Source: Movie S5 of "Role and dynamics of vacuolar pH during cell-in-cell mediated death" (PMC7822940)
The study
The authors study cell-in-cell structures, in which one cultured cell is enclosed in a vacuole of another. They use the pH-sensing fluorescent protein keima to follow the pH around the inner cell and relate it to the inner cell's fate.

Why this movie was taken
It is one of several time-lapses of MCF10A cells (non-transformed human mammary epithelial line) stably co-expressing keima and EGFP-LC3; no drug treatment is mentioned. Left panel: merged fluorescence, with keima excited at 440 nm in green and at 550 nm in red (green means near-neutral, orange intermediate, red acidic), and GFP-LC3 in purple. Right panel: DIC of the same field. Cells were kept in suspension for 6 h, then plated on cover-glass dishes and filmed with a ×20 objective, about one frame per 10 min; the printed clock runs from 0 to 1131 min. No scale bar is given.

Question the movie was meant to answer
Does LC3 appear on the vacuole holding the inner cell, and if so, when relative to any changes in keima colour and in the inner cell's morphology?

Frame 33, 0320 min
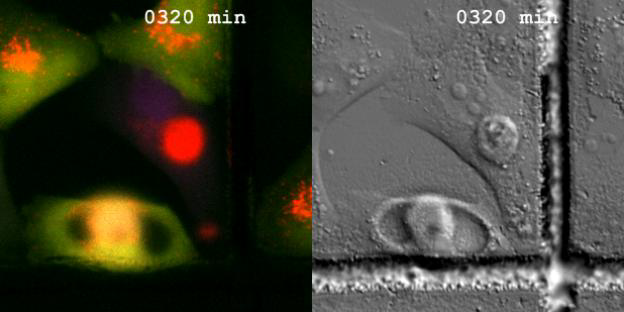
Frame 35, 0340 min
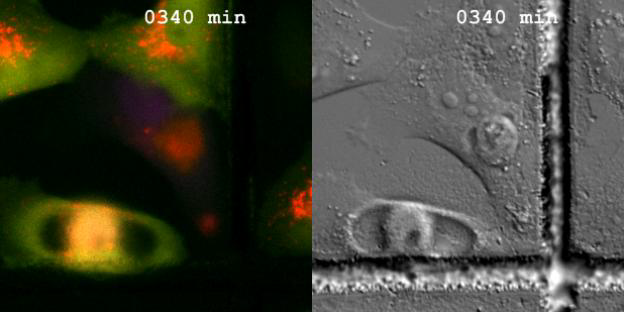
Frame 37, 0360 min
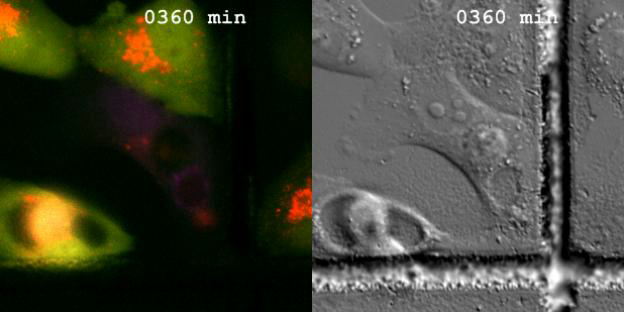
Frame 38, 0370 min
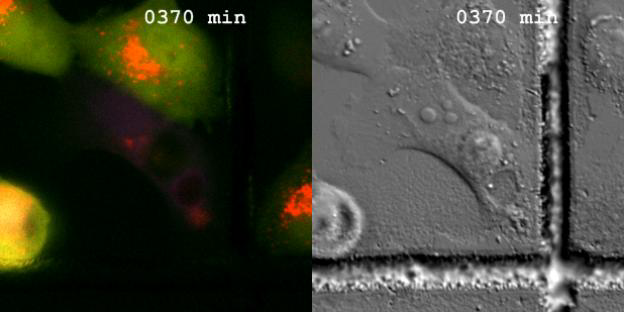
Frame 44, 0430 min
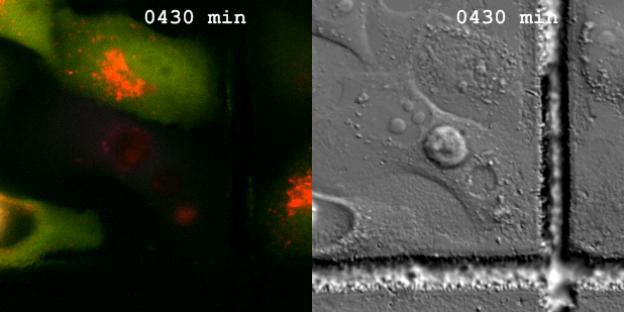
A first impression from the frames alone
The corpse vacuole neutralises and loses most keima before a transient LC3 ring forms and acid returns. Seen: strong acidic keima persists to 330 min. At 340 min the 550 nm signal drops while 440 nm rises, and both are nearly gone by 350-360 min. A complete LC3 ring follows at 390-410 min and is essentially gone by 430 min. Acidic keima returns from about 400 min. Established: raised vacuolar pH or membrane damage can recruit ATG16L1 through V-ATPase and lipidate LC3 on single membranes. Inference: the ring marks a damage and repair cycle on an already digestive vacuole, not its first maturation. The 30-50 min gap between pH loss and ring is unexplained. This is one cell at 10 min sampling.

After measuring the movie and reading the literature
A cell's digestive vacuole empties, then gains LC3
In one cell, a vacuole digesting a swallowed dead cell became less acidic and lost almost all of its soluble fluorescent contents within about 20 minutes, and only about 40-60 minutes after this began was it briefly coated with the autophagy protein LC3 while acidity returned.

This is one event in one cell, and no tracer shows where the lost material went. Within those limits the observation is confirmed.

A dead cell sits in a vacuole of a living MCF10A host. Its keima turns acidic at about 70-150 min with no LC3 ring visible and stays saturated red until 330 min. At 340 min red falls from at least 252 to 105 while green rises from 21 to 35: a partial loss of acidity. By 350 min both are at cytosol level, so at least 90% of the keima excess is gone, yet the corpse remains in DIC. A small red body beside it keeps its signal, a neighbouring cell's red rises and DIC sharpness is steady, so focus, bleaching and scaling do not explain it.

LC3 follows. A faint ring starts on the corpse vacuole at 380 min, peaks at 400 and is nearly gone by 430-450. Residual keima is acid again at about 14% of the earlier clipped level. The first reader missed a second, keima-poor vacuole that appears at 350 min and carries its own LC3 ring before the corpse does.

The interpretation is partly supported. 'Already digestive, not first maturation' fits the prior acidity. Damage and repair is possible but untested. I slightly favour brief opening to the outside followed by resealing: content goes, the corpse stays, a fluid vacuole appears, host GFP-LC3 does not fill the lumen, and host keima signal does not stay raised. The last two tests are weak: acidity can hide GFP, and host signal does rise slightly at 340-350 min. Apparent swelling fails one of three thresholds. Macrophage eructophagy matches in neutralisation, loss of fluid tracer, retained particles and LC3, but its LC3 begins during opening and lasts minutes; here it lags by about 40 min and lasts about 50. In MCF10A, drugs that disturb vacuolar ion balance put LC3 on entotic corpse vacuoles.

The paper uses this movie as its example of LC3 after entotic death and describes pH as falling after LC3; the preceding loss is not mentioned in what I read, nor in the figures viewed. Keima loss repeats in 0 of 5 other movies, only two of which show LC3 with a corpse. One, S2, shows a colour reversal in a live inner cell with content kept, so acid can reverse without loss. A fluid dye in the medium that enters at the moment of loss would decide the route.

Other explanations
(a) Vacuole rupture into host cytosol, repair and damage-driven LC3 (first reader): about 0.28. For: small transient host 440 rise; LC3 after leakage, with acidification in some triggers, is known. Against: no GFP-LC3 in the lumen, no lasting host keima rise, host survives to 1131 min. Not excluded.
(b) Fusion with a neutral fluid vacuole, then fission: about 0.11. For: two vacuoles at 350 min. Against: keima is not conserved and the new vacuole is keima-poor (red 8).
(c) Keima destroyed or quenched in place: about 0.08. For: its destination is not seen. Against: it survived about 200 min in acid, then both bands vanished within 20 min.
(d) Focus, bleaching, scaling or clipping: about 0.03. Against: neighbouring red body and cell keep their red, DIC sharpness steady, green rises transiently.
(e) Ordinary first-maturation LC3: about 0.02. Against: strongly acid for about 200 min beforehand with no ring.

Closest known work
PMC9163141 (opened), nearest: eructophagy. Same: transient phagolysosome neutralisation, soluble content lost without cytosolic rise, solid cargo kept, LC3-GFP recruited, function resumed. Differs: primary macrophages with microbes or particles; opening shown with tracers; LC3 starts during opening and lasts minutes. Left as new: one epithelial host with an entotic corpse, the delay before LC3, and an LC3-positive fluid vacuole coming first.
PMC9082624 (opened): in MCF10A, monensin or SaliP puts GFP-LC3 on entotic corpse vacuoles (monensin's effect blocked by BafA1). Same vacuole and line; drug-induced, no spontaneous content loss in the passages read.
PMC13144738 (opened): calcium leakage after endomembrane damage triggers LC3 in macrophages, some compartments acidify later. Same order; different trigger and cell.
PMC7822940 (source, opened): post-death LC3, without the preceding loss.
Not opened (abstracts): PMC10476172, PMC10481663, PMC12128658 (TECPR1 damage-driven LC3). Florey 2011 and 2015 known only as cited in PMC9082624.

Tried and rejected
Focus, bleaching, splicing and rescaling rejected for frames 34-46. Swelling (+38%, fixed cut) withdrawn as firm evidence after a relative-threshold retest gave +30, +21 and -12%. Host green leak test kept only as weak evidence: expected rise 2-3 units, and its mask changes between frames. GFP exclusion downgraded because lumen acidity may hide GFP. My first statement that S2 is flat was incomplete: its dead inner cell is flat but its live inner cell reverses colour. General dimming at frames 48-49, so later intensities are not compared. Corpse tracking before frame 10 is approximate; S3 frames where the tracker jumped to a bright neighbour were ignored.

